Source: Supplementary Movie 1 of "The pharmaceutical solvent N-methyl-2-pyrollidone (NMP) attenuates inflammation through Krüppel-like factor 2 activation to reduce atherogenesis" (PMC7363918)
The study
The authors test whether the pharmaceutical solvent N-methyl-2-pyrrolidone (NMP) affects inflammation and the transcription factor KLF2 in mouse and human cells and in a mouse model of atherosclerosis.

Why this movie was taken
It is one of a pair comparing two treatments in a flow adhesion assay. A monolayer of human umbilical vein endothelial cells (HUVECs) was grown in a flow chamber, and human THP-1 monocytic cells were added on top in medium with TNF-α (2.5 ng/ml), an inflammatory cytokine, either alone or with 1 mM NMP. After 6 h, recirculating flow was applied at 5 dyn/cm2 and video was recorded for 3 min. From the file order this is probably the TNF-α alone condition, but no label confirms it. Single greyscale panel; no fluorescent marker is stated for this assay. No clock or scale bar is known; the file has 917 frames, about 236 of them distinct.

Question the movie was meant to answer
What happens to the THP-1 cells on the HUVEC monolayer while flow is applied?

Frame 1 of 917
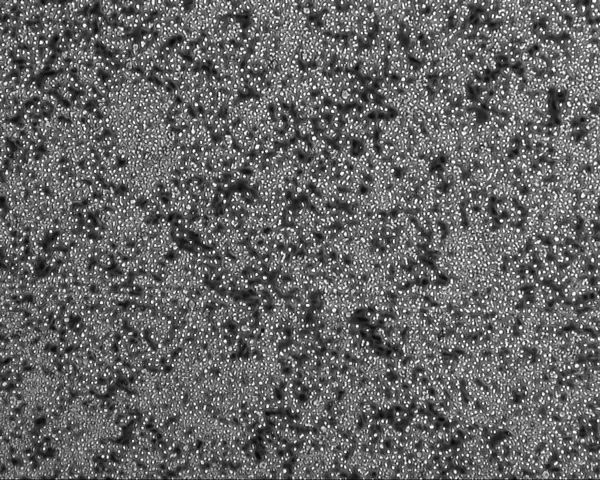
This is a model of an inflamed vessel wall: a HUVEC sheet stands in for the endothelium, and THP-1 cells lying on it stand in for blood monocytes. In other work, TNF-α drives NF-κB in endothelial cells, and over several hours they make E-selectin, VCAM-1 and ICAM-1. Monocytic cells grip these through selectin ligands and the integrins VLA-4 and LFA-1. KLF2 normally restrains this adhesive programme, which is why an agent that alters KLF2 might change how many monocytes hold on. Flow at 5 dyn/cm2, a modest shear, will test those bonds: cells that have only settled should be swept away, while firmly bound cells should stay.

At the start, THP-1 cells cover nearly the whole endothelium, as thousands of small, rounded, refractile bodies, packed almost shoulder to shoulder in places. The darker irregular gaps are probably bare endothelium, though HUVEC borders cannot be resolved, so the monolayer's integrity cannot be judged. The cells' mostly round shape suggests that few have spread or crawled beneath the endothelium. Six hours without flow lets gravity deliver cells everywhere, so this density reports loading as much as adhesion; a still frame cannot separate bound from resting cells, or show whether flow has begun.

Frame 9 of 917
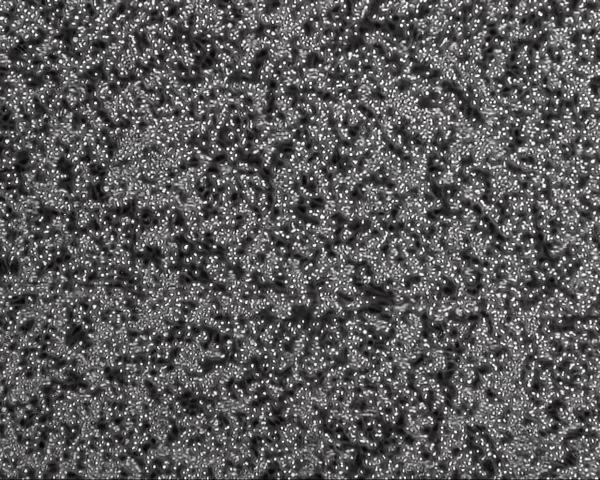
Flow now appears to be dragging loosely held THP-1 cells across the endothelium. Many cells, especially in crowded patches, are smeared along one shared axis, while sharp, round cells persist among them. This fits a mixed population: cells resting on the sheet or on one another are mobilised first, while neighbours with enough bonds, probably VLA-4 to VCAM-1 and LFA-1 to ICAM-1, resist. Sharpness in one frame does not prove firm arrest, however, since slow rolling would also look sharp.

The dense carpet has become more broken, and wider gaps expose elongated, probably endothelial, shapes. The onset is abrupt: the gap pattern is largely rearranged within two to four frames, too fast for crawling, and about a fifth fewer THP-1 cells can be resolved, although smearing hides some. The field itself has not moved, because the minority of cells that hold are still in exactly the same places, so passive transport is the likely cause. Most of the surface still carries cells, so this is early loosening and redistribution rather than clearance. It supports the earlier caution that initial density reflected loading as well as adhesion.

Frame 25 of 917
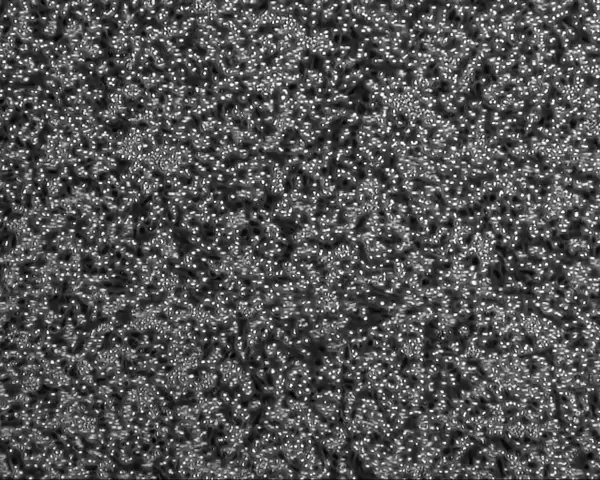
THP-1 cells are still being stripped and carried along the endothelium, and the carpet is thinning modestly. Streaks along the same axis have become more widespread and dark gaps more numerous, yet most of the sheet remains covered. Neighbouring cells are rearranged too much to track individually, so direction and speed stay unresolved. Because the flow recirculates and cells also arrive from upstream, coverage reflects loss minus arrival rather than detachment alone.

A few tightly packed patches keep their place while the cells around them change. These patches may be held by many adhesive bonds, by THP-1 cells sticking to one another, or by mutual shelter from flow. At this shear, a rounded cell should feel roughly several hundred piconewtons, far more than a single integrin bond usually sustains, so holding on probably requires clustered bonds. Firm arrest of individual cells is not yet shown.

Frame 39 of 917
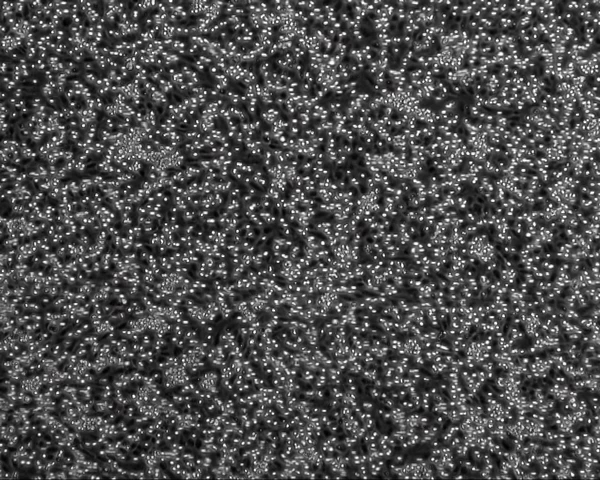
The THP-1 population is separating into a mobile layer and a few islands that resist the flow. Several tightly packed clusters hold their positions across the whole interval and stand out more clearly as the cells around them thin and change places. The endothelium itself has therefore not shifted, which strengthens the case for passive transport of loose cells over it. Clusters may last because their cells share bonds to the HUVECs and to each other, or because inner cells are sheltered from drag; local patches of higher VCAM-1 or ICAM-1 are possible but untested here.

Clearance is still modest. Gaps between the islands keep changing shape, and cells occupy some areas that were bare moments before, so cells from upstream probably replace part of what leaves. Streaking eases midway and then returns, so the mobile cells may be moving unevenly, perhaps because the pump pulses, although frame blending could also contribute. Streaking alone is therefore a poor measure of how many cells have detached.

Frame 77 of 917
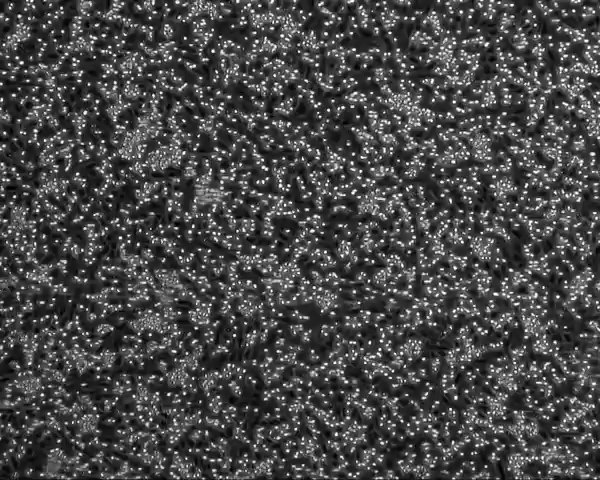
The THP-1 layer keeps thinning gradually under flow, and clumps travel as well as single cells. A compact patch of cells, smeared along the flow axis, now lies beside the paired islands; two frames earlier it lay upstream of them, and it has since moved about a fifth of the field's width. It is an aggregate held together by cell-to-cell adhesion, and it shows that flow runs from the paired islands' side toward the large island. Clustering alone therefore does not secure a cell: the islands that stay put probably also have enough integrin bonds to the HUVECs at their base.

The mobile single cells drift the same way but about four times more slowly than the clump, as expected if a clump reaches higher into faster fluid while single cells stay close to the sheet. Their typical step also shortens during this interval, by roughly a third, so the fastest cells are probably leaving first, although uneven pumping could do the same.

Several islands still hold their places, while the looser cells between them remain rearranged and the dark gaps are wider and more connected. Most of the endothelium is still well populated.

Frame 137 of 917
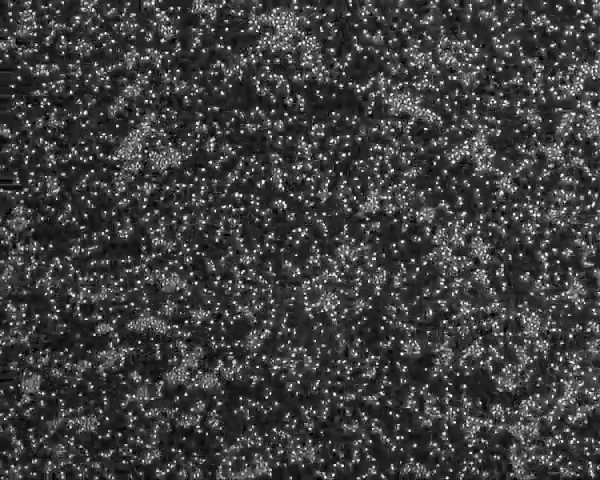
The flow keeps depleting the loose THP-1 cells, while the islands hold on and trade cells at their edges. The smeared patch I described earlier swept on downstream and crossed the field within several frames, which confirms a passing aggregate rather than an adherent one. In contrast, at least three islands keep their positions throughout, and they stand out more as the cells around them become sparser.

Their outlines are not fixed: the large island broadens on its upstream flank, later on its downstream flank, and narrows again each time around a lasting core. Passing cells probably lodge there briefly, slowed by sheltered flow or cell-to-cell contact, and leave before they form enough integrin bonds to the HUVECs. A dense group has also become more distinct elsewhere, so THP-1 cells may be accumulating as well as being exposed by thinning around them.

The anchored population is already well defined. Roughly a third of the resolved cells, about a thousand, keep exactly the same places, and only about a dozen or two are gained or lost over some fifty frames. About 150 of them stand alone, so single cells can arrest without an island. Net loss, about a sixth of resolved cells, therefore comes almost entirely from the mobile layer.

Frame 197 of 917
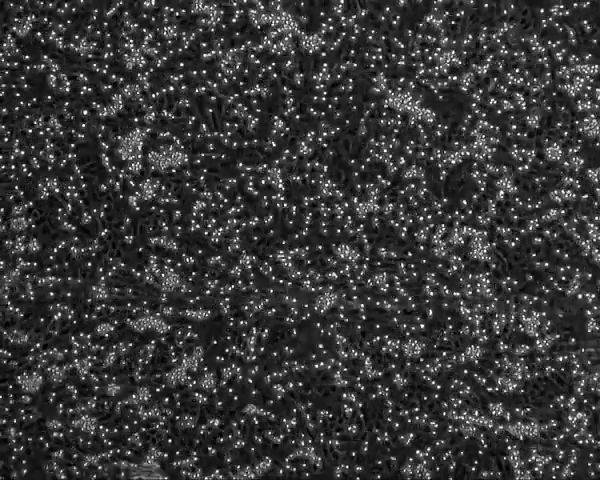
The flow is still peeling away the loose THP-1 cells, exposing a more extensive anchored population. Early in the interval a large, smeared aggregate is swept downstream, past the paired islands and across the large stable island, and is gone within about eight frames. It neither lodges nor tears the island away, so contact with a passing clump does not break the island's grip, and so brief a contact is probably too short for the clump's cells to bond.

Besides the long-lasting islands, several smaller rosettes now stand clear and have kept their positions throughout this interval, while the cells around them thin and rearrange. Because they were already faintly present, the distinct group I took as possible accumulation was more likely uncovered by thinning. Many island cells are resolved as separate round bodies side by side, so much of each island may be one layer, with most cells able to bond to the HUVECs directly. The paired islands have lost much of their fringe and separated, as expected if poorly bonded edge cells leave first. Another smeared aggregate is moving downstream along the field's edge at the end.

Elongated HUVEC outlines now fill many of the gaps, suggesting that the endothelium remains largely in place there, though its junctions cannot be assessed. Many isolated single cells also keep their places, while others are still being carried through.

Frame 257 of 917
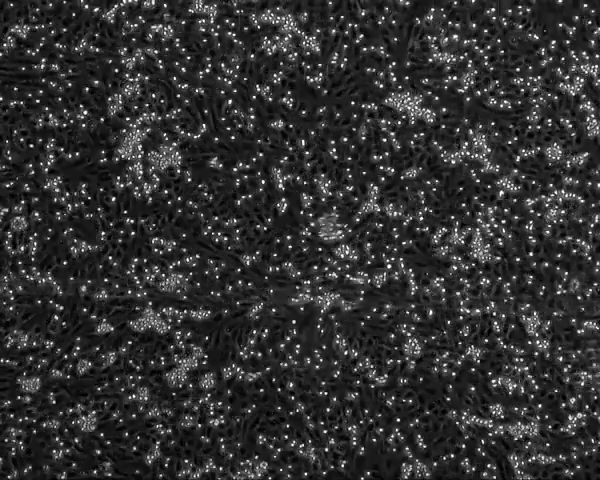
The flow is still thinning the loose THP-1 layer, while the anchored islands keep their cores and temporarily hold passing cells. Two smaller clusters downstream of the large, stable island swell early in the interval and then shrink back to lasting cores. This repeats the edge exchange seen before: contact with a cluster seems to delay a cell, but without enough integrin bonds to the HUVECs it is probably lost again.

Two compact aggregates are carried downstream in turn. The first briefly appears to enlarge the paired islands, but two frames later it lies beyond them and the pair is unchanged, so it passed rather than joined. The second follows soon after, farther from the pair, and has reached mid-field by the end. Both travel about three times as fast as the single mobile cells among them, consistent with clumps protruding into faster fluid. Among the sharp single cells two populations coexist: about half of all resolved cells hold their places, while the rest drift steadily downstream close to the sheet. Whether the drifting cells roll on selectin bonds or merely tumble is not resolved.

Elongated HUVEC outlines now show through much of the thinned area, with no obvious large-scale peeling of the sheet.

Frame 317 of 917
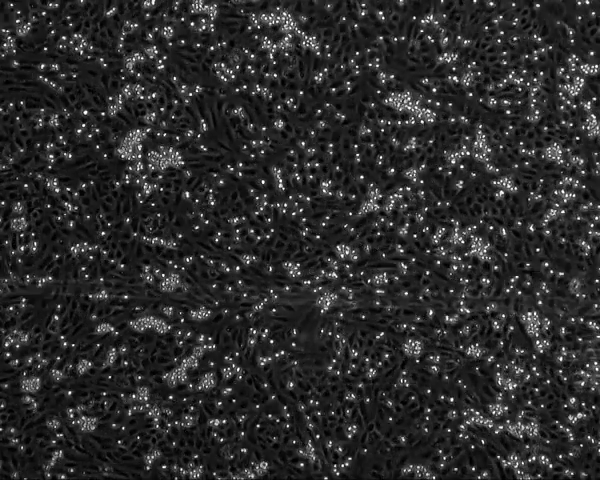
The THP-1 population is shifting further toward its anchored fraction: flow removes mobile cells while anchored ones stay, so about two thirds of the cells now hold their places, up from about half. The large stable island and the smaller clusters around it keep their cores throughout, and even a rosette of only a few cells holds its place. Large size is therefore not needed for resistance, which points to bonds with the HUVECs, probably integrin-mediated, more than to shelter inside a big clump.

The smeared mid-field aggregate was carried on downstream and left early without lodging, as expected for cells bound mainly to one another. Island edges still gain and lose cells, and the paired islands stay separate. Scattered cells still change places, so loss continues alongside some resupply.

More of the endothelium is exposed as a swirling, closely packed sheet without obvious tears, so THP-1 loss is unlikely to reflect widespread HUVEC detachment, although junctions remain unresolved.

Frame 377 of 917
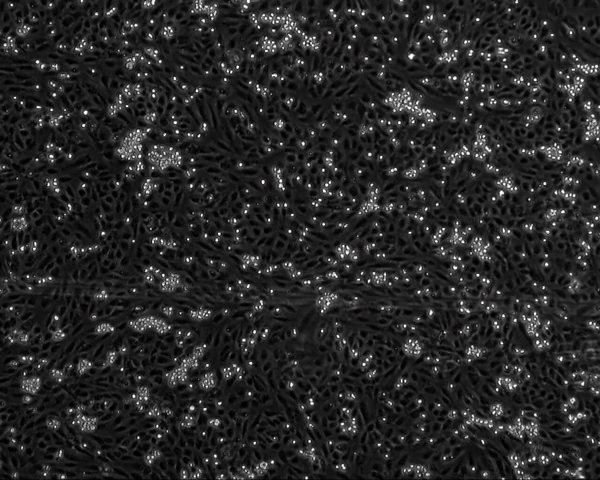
The flow has now stripped much of the loose THP-1 fraction from between the islands, and firmly held cells, a minority of those first loaded, now make up most of what remains. Scattered mobile cells thin steadily across the field, while large islands and small rosettes keep their cores, including one compact rosette whose ring of round cells becomes clearer as its surroundings empty. A loose, elongated group near it gathers early and then disperses, so THP-1 cells still accumulate briefly without securing enough bonds to the HUVECs.

A short row of cells along the flow axis keeps its place, which shows that very small groups can hold as firmly as islands. In other flow assays leukocytes form such rows when bound cells catch passing ones, but these cells held the same spots well before the sheet was uncovered, so this row was probably in place before or soon after flow began rather than built up now.

The exposed HUVEC sheet stays largely continuous. A smooth dark patch just downstream of the large island could be a thin-spread cell or a small gap, but it does not visibly grow.

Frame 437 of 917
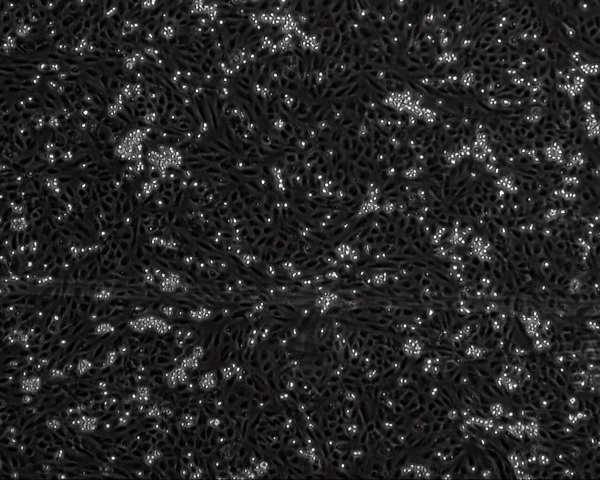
The THP-1 layer is approaching a slower phase of loss: most easily moved cells have gone, and what remains is mainly the anchored fraction, about nine cells in ten, plus a thin traffic of passing cells. The large islands and rosettes keep their cores throughout, and the short row beyond the large island also persists. A loose column of cells near that row disperses early, leaving three or four cells beside a larger round body.

Many isolated THP-1 cells also keep the same places through the interval, so clustering is not required for arrest; integrin bonds to the HUVECs are the likely anchor, though untested here. Other singles still come and go. One compact aggregate passes the elongated islands and travels downstream across much of the field without staying. Only a handful of cells appear to gain or lose a lasting hold, roughly in balance, so resupply continues with almost no lasting capture.

The HUVECs show as a largely continuous cobblestone-to-swirling sheet, and the dark patch beside the large island does not enlarge, which argues against a tear spreading under flow.

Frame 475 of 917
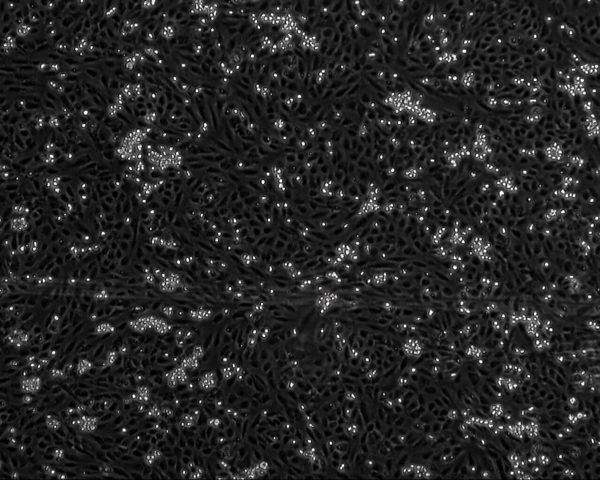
The THP-1 cells now show the two fates side by side: anchored groups stay put while an unbound aggregate is carried past them. One smeared clump appears below the paired islands, then mid-field, then on the large stable island's side, before it leaves the field downstream. It crosses more than half the field within about 13 frames, near several rosettes, without lodging, and moves roughly twice as fast as the single cells still in transit. Its cells probably hold one another better than they hold the HUVECs, and its height exposes it to faster fluid.

Most island cores, short rows and many single cells keep their places, so net loss is now slow. A small rosette and an island farther downstream end the interval with extra cells at their edges, but similar gains have been temporary. The exposed HUVEC sheet shows no spreading tear.

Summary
This movie models monocyte adhesion to inflamed endothelium. In other work, TNF-α makes endothelial cells display E-selectin, VCAM-1 and ICAM-1, and monocytic cells stay only if their bonds withstand shear. At frame 1, THP-1 cells carpet the HUVECs, mixing settled and bound cells. By frame 9 many are streaked along one axis as flow moves loose cells, while the field itself stays still. By frame 39 islands hold their places in a shifting population. From about frame 77 an anchored population of roughly a thousand to thirteen hundred resolved cells stays nearly constant, with few gains or losses, while the mobile layer drains away downstream and aggregates pass through without lodging. By frame 317 the endothelium is widely exposed, and from about frame 437 loss is slow. At frame 475 islands, rosettes, short rows and many single cells remain on a largely continuous HUVEC sheet, and the rest of the file, to frame 917, changes little: about 1,360 resolved cells become about 1,310. Probably each holds through clustered integrin bonds, though no molecule was imaged. Times are frame numbers because no clock is known.

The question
Flow removes most of the THP-1 cells, while an adherent minority, roughly a fifth of those resolved at the start, stays. Nearly half of the retained cells sit in groups of five or more, but about a quarter stand alone. Coverage falls from nearly the whole sheet to about a tenth. Most retained cells already occupy their final spots by about frame 30, so the outcome is largely set by bonds made before or soon after flow starts, not by capture from the stream. Single mobile cells drift downstream along the sheet, and clumps move two to four times faster; whether the drifting cells roll on selectins is not resolved.

The paired movie starts with similar coverage but ends with about three times as many anchored cells, on well over half the sheet, although its mobile cells advance by similar steps per frame. One treatment therefore left far fewer monocytes attached, and this movie shows that one, if the two chambers are otherwise comparable. KLF2 activation reduced TNF-α-driven monocyte adhesion and VCAM-1 in other endothelial work (PMC5532219). If NMP acts that way, this would be the NMP condition, contrary to the guess from file order; if it is TNF-α alone, NMP would have raised adhesion. No label settles this, and one field per treatment is not a replicate.

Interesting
First, retained THP-1 cells are clustered two to three times more than chance, at sites stable from frame 39 to the end. Patches of HUVECs with more VCAM-1 or ICAM-1 could explain this, as could THP-1 cells sticking together or crowded settling before flow. I am confident of the pattern, not the cause. Staining both molecules after flow, blocking VLA-4, LFA-1 or homotypic adhesion, and loading fewer cells would separate these.

Second, aggregates cross the field without lodging, near frames 77, 150, 250, 413 and 450, though clusters resist flow elsewhere. Contact time during the static 6 h may therefore matter more than clustering. The near absence of new lasting attachments fits this. I am moderately sure. Perfusing preformed aggregates over HUVECs, with and without a static pause, would test it.

Third, the HUVEC sheet contains swirling, elongated domains and cobblestone domains, and a cell-poor patch lies just downstream of the large island in most frames. Endothelial state or disturbed flow might shape local adhesion; this is speculative. Mapping THP-1 positions against junction and KLF2 staining, then reversing the flow, would test both.

